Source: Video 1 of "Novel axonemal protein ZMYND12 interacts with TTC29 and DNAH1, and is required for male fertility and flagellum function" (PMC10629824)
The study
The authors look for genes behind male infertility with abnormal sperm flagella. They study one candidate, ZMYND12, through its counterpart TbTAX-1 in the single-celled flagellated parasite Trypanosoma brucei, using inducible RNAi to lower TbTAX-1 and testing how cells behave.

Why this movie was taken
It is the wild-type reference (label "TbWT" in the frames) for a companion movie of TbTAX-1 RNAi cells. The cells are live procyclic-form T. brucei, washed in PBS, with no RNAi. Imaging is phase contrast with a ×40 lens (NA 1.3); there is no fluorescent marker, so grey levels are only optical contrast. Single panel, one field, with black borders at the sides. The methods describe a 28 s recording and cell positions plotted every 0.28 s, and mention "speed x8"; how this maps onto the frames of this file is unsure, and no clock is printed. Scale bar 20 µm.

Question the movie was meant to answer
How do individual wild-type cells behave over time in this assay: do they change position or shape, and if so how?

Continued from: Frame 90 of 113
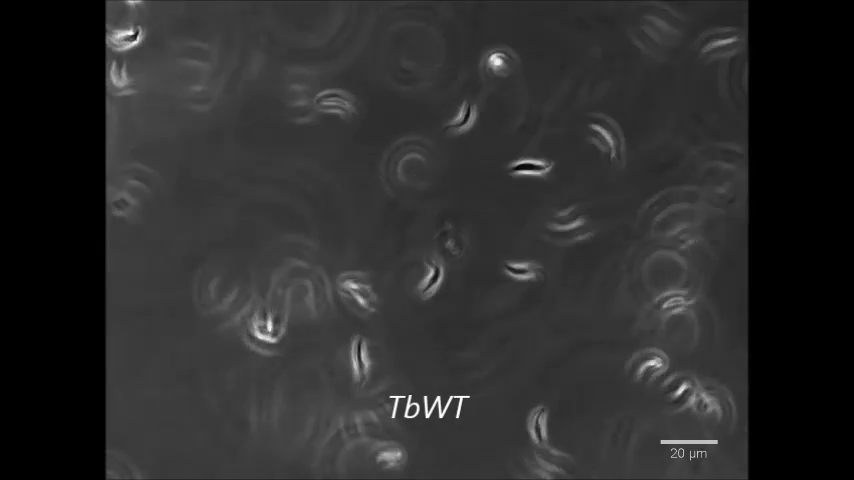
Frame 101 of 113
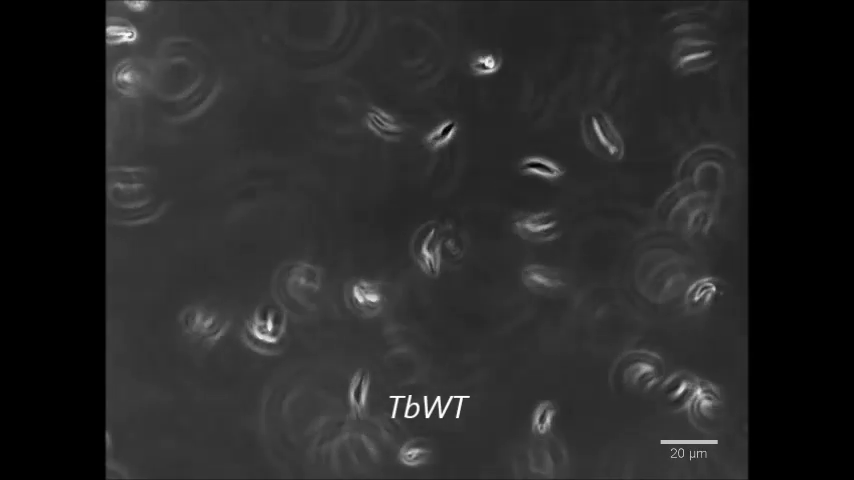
A long run is interrupted and then resumed: the cell that left the mid-left group, steady for over thirty frames, curls into a sharp hook right of centre and moves only about 1 µm in six frames. It then straightens, gains about 7 µm in the next five and blurs, probably moving in depth. Loss of travel coinciding with strong curling resembles the pause seen earlier in another cell, and a brief tumble with reversed beating is a likely cause, though waves are not resolved.

Other cells keep their courses. At top centre, a cell moves about 9 µm down and left with its thin, dark end ahead, and that end flexes repeatedly. This fits the flagellated tip leading, as tip-to-base waves would require. Left of it, an out-of-focus cell gains about 18 µm in steady steps on a converging course, roughly 6–7 µm/s if 28 s spans the file. Another cell passes the stationary compact object near the centre, moving about 9 µm.

The cell that folded earlier hooks again, extends a thin end and settles into an arch, shifting about 5 µm; active bending or rolling could contribute. The trident-like form remains unchanged.

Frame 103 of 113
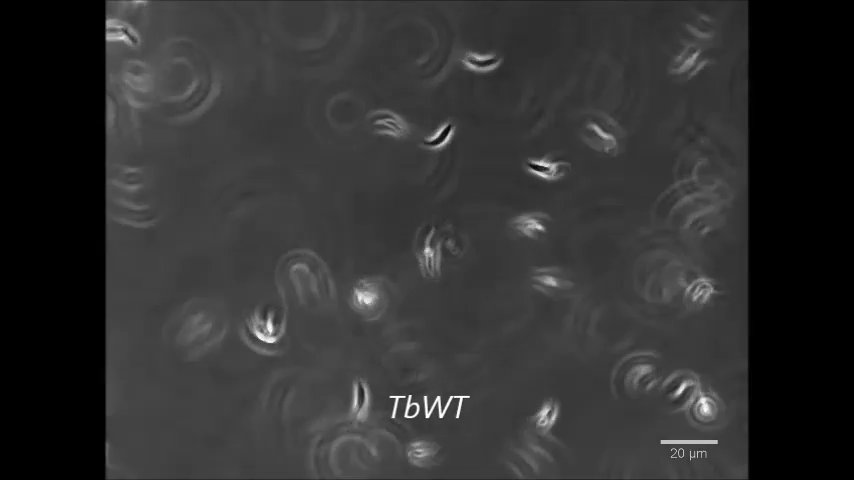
The flagella reshape and tilt these cells within two frames, while no cell I can follow shifts more than about 4 µm. At top centre, a cell opens stepwise from a bright spot into a shallow arc about 13 µm long, almost in place. It probably tipped from near end-on into the focal plane, since the microtubule corset resists lengthening at this speed. At lower right, another cell condenses into a ringed bright spot, probably tipping the opposite way.

The swimmer whose thin end led earlier passes through an S and then a smooth arc, so bends of both signs can share one body, as a travelling wave would produce; wave direction is still unresolved. Right of centre, one cell edges left while the cell below it, the swimmer that recently paused, edges right, each by a few micrometres, which favours separate thrust over bulk flow. The trident-like form at lower left again hardly changes, and a short curved body beside the scale bar also keeps its place and nearly its shape, so both are exceptions among these active cells and are probably attached.

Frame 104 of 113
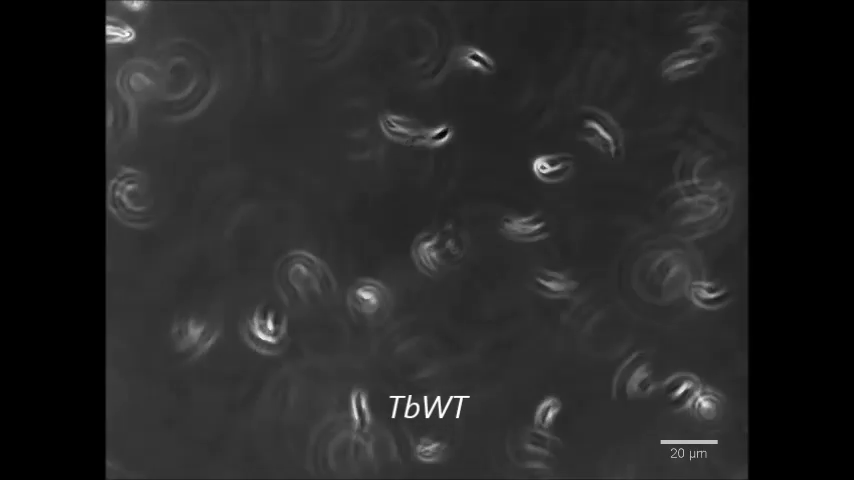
The flagella again reshape and tip these cells within one frame, while the cells I can follow shift by no more than about 3 µm. Near top centre, the two cells on converging courses now meet: their outlines, separate a frame ago, run together as one shallow arc about 25 µm long. That is too long for one of these cells, and the thin part between them is probably the leading flagellated end of the right-hand swimmer reaching toward its neighbour. Earlier neighbours met like this and then parted, so a passing encounter is likelier than adhesion, and overlap in depth would look similar.

Just above, the arched cell shortens and tilts, partly undoing its recent opening, as reversible tipping would. Near the right edge, a compact ringed cell opens into an elongated, curved body, probably tipping the other way. The two cells right of centre keep edging apart, left and right, while the trident-like form stays unchanged.

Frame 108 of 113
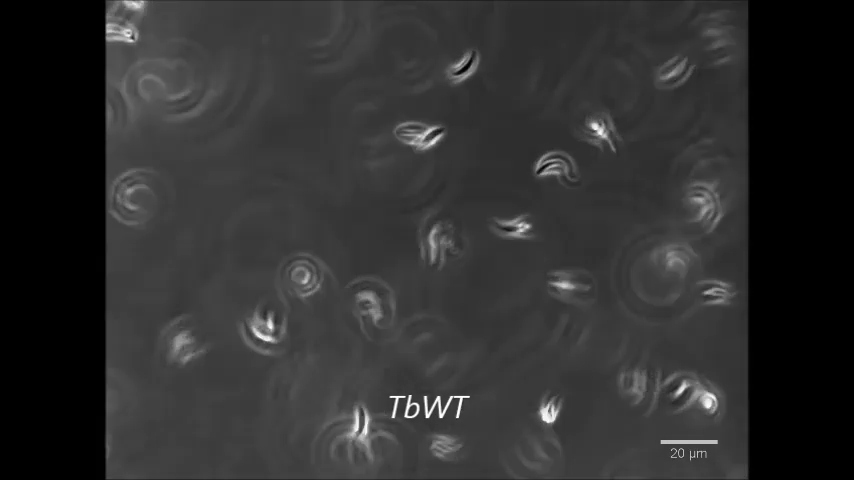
The two swimmers that met near top centre now slide across one another rather than stopping end to end. Their joint outline folds from a shallow arc through a V into a crossing pair, shrinking from about 25 to 18 µm, mainly because the left cell advances about 5 µm. The two bodies keep separate outlines and differ in focus, so they are probably passing at different depths; this weakens adhesion further, although they have not yet separated.

Right of them, a compact, curled cell opens almost in place into an arch whose thin end curls the opposite way. Tilting probably contributed, but the opposed curvatures again show more than one bend on a body, as a travelling axonemal wave would produce. The cell above the pair condenses, then reopens as an arc turned roughly a right angle, a fast reorientation with only about 5 µm of travel.

Right of centre, the two cells moving apart each gain another 4–5 µm, which fits sustained thrust. The trident-like form stays unchanged.

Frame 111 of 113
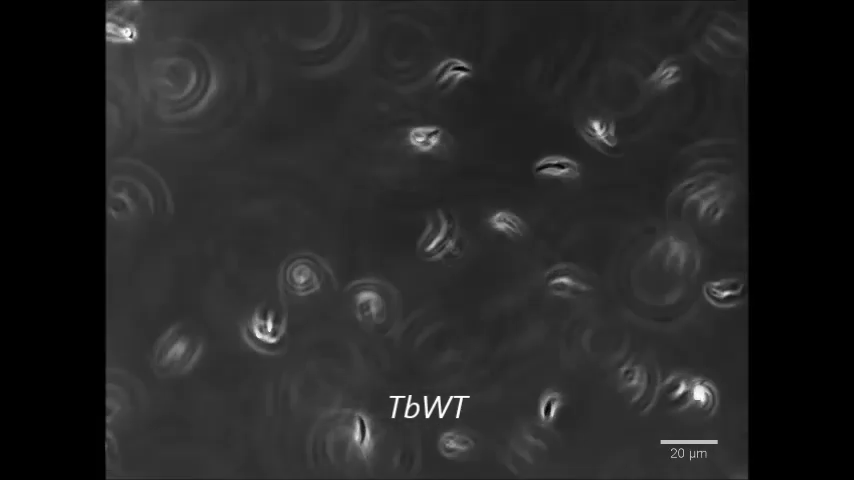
The flagella keep bending and turning these cells faster than they carry them. The two swimmers near top centre now overlap almost completely: their crossing outline closes through a V into a compact form, from about 18 to 12 µm long. Continued sliding at different depths explains this best, probably with some tilting, but the bodies can no longer be told apart and they have not yet separated. Just above, the arced cell swings from oblique to nearly horizontal and then bows, shifting only about 4 µm.

To the right, the arched cell loses its opposed curl, then flattens within one frame, almost in place; a changing axonemal bend or a roll could do this. Right of centre, the upper cell still edges left about 2 µm, but the lower one no longer advances, so its thrust is not constant. At the left edge, a cell's rings broaden as it shifts about 5 µm, probably while moving in depth. The trident-like form still hardly changes.

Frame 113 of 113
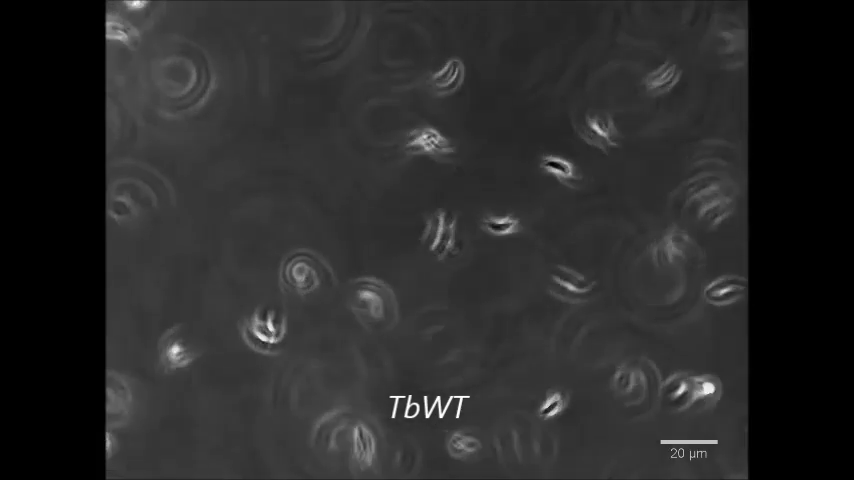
The flagella are still bending and tipping the cells in these last two frames, with shifts of only about 2–3 µm. Right of centre, the lower of the two parting cells goes from an arch through an S to the opposite curvature. A bend passing along the axoneme would give this order, but several beats may separate the frames, and a roll remains possible. Its upper neighbour edges about 2 µm further left. The overlapping swimmers near top centre re-extend from about 12 to 17 µm as a crossing pair, which supports passing at different depths, though the movie ends before they separate. At lower left, a diffuse oval cell condenses into a bright spot, probably tipping end-on, while the trident-like form stays unchanged.

Overall, wild-type cells change both position and shape: many swim persistently, at least two stopped in a curled posture and then resumed their course, and others flex or turn with little travel. TbTAX-1 loss should be judged against this mixture; wave direction was never resolved.

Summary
Each procyclic trypanosome is driven by one flagellum attached along its body. Known biology is that dynein-powered axonemal waves, normally running tip to base, pull the cell flagellar tip first, while the elastic microtubule corset bends and recovers. Here beating is inferred from body bending, because individual waves were never resolved.

Times assume that 28 s spans the 113 frames. From the first second, several cells were already running on steady, divergent courses at about 3–7 µm/s while bending, rocking and tipping through the focal plane. One pale cell ran about 32 µm (frames 1–31), then stayed within about 4 µm for roughly 6 s in a curled horseshoe (frames 31–57), and then ran about 48 µm further in nearly the same direction. A second cell left a mid-left group, held roughly 6 µm/s (frames 56–90), stalled for about 1.5 s while hooked (frames 90–96) and moved on. From about 25 s (frames 101–113), two swimmers met and overlapped, and had not separated at the end. A fixed compact object excludes stage drift, and opposed swimming directions argue against bulk flow.

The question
Wild-type cells change both position and shape. Many swim persistently on independent courses, and their outlines flip while they travel, as expected if they beat and roll. Others bend, hook or tip while moving only a few micrometres over several frames. These are not fixed classes, since two cells went from run to pause and back. Shape and orientation change within one frame, whereas displacement accumulates over many (frame 62). A trident-like form at lower left and a short curved body beside the scale bar barely change throughout and are probably attached.

The movie answers clearly that most cells are active and that many swim. It answers only partly how: beat frequency, wave direction and three-dimensional paths are unresolved, and bending cannot always be separated from rolling or tilting. Without the RNAi movie, it says nothing about TbTAX-1 function.

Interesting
1. Runs interrupted by curled pauses. Travel stops as the body curls and resumes as it opens. In tumbling procyclic cells, a reversed distal beat accompanies a proximal flagellum locked in a curve (PMC6737910), which would fit. I am confident of the pauses in two cells, not of the cause. Imaging at 100 Hz or faster with a flagellar marker would show whether waves reverse. A J-shaped cell near the bottom, which repeatedly flips curvature and ends only about 16 µm from its position in frame 18, may tumble more often or be loosely tethered.

2. A thin end leads and bends strongly. In frames 56–61 and 101, swimmers travel with a thin end ahead, and elsewhere hooks form near one end. This fits thrust from the flagellar tip. I am moderately sure the end is anterior; a fluorescent flagellar-tip or paraflagellar rod marker would confirm it.

3. Frequent end-on postures and focus changes. Swimming has a depth component, so planar tracks probably underestimate speed and could bias wild-type versus RNAi comparisons. I am fairly sure of the tilting, less so of its size. Holographic three-dimensional tracking, or shallow chambers, would measure it.

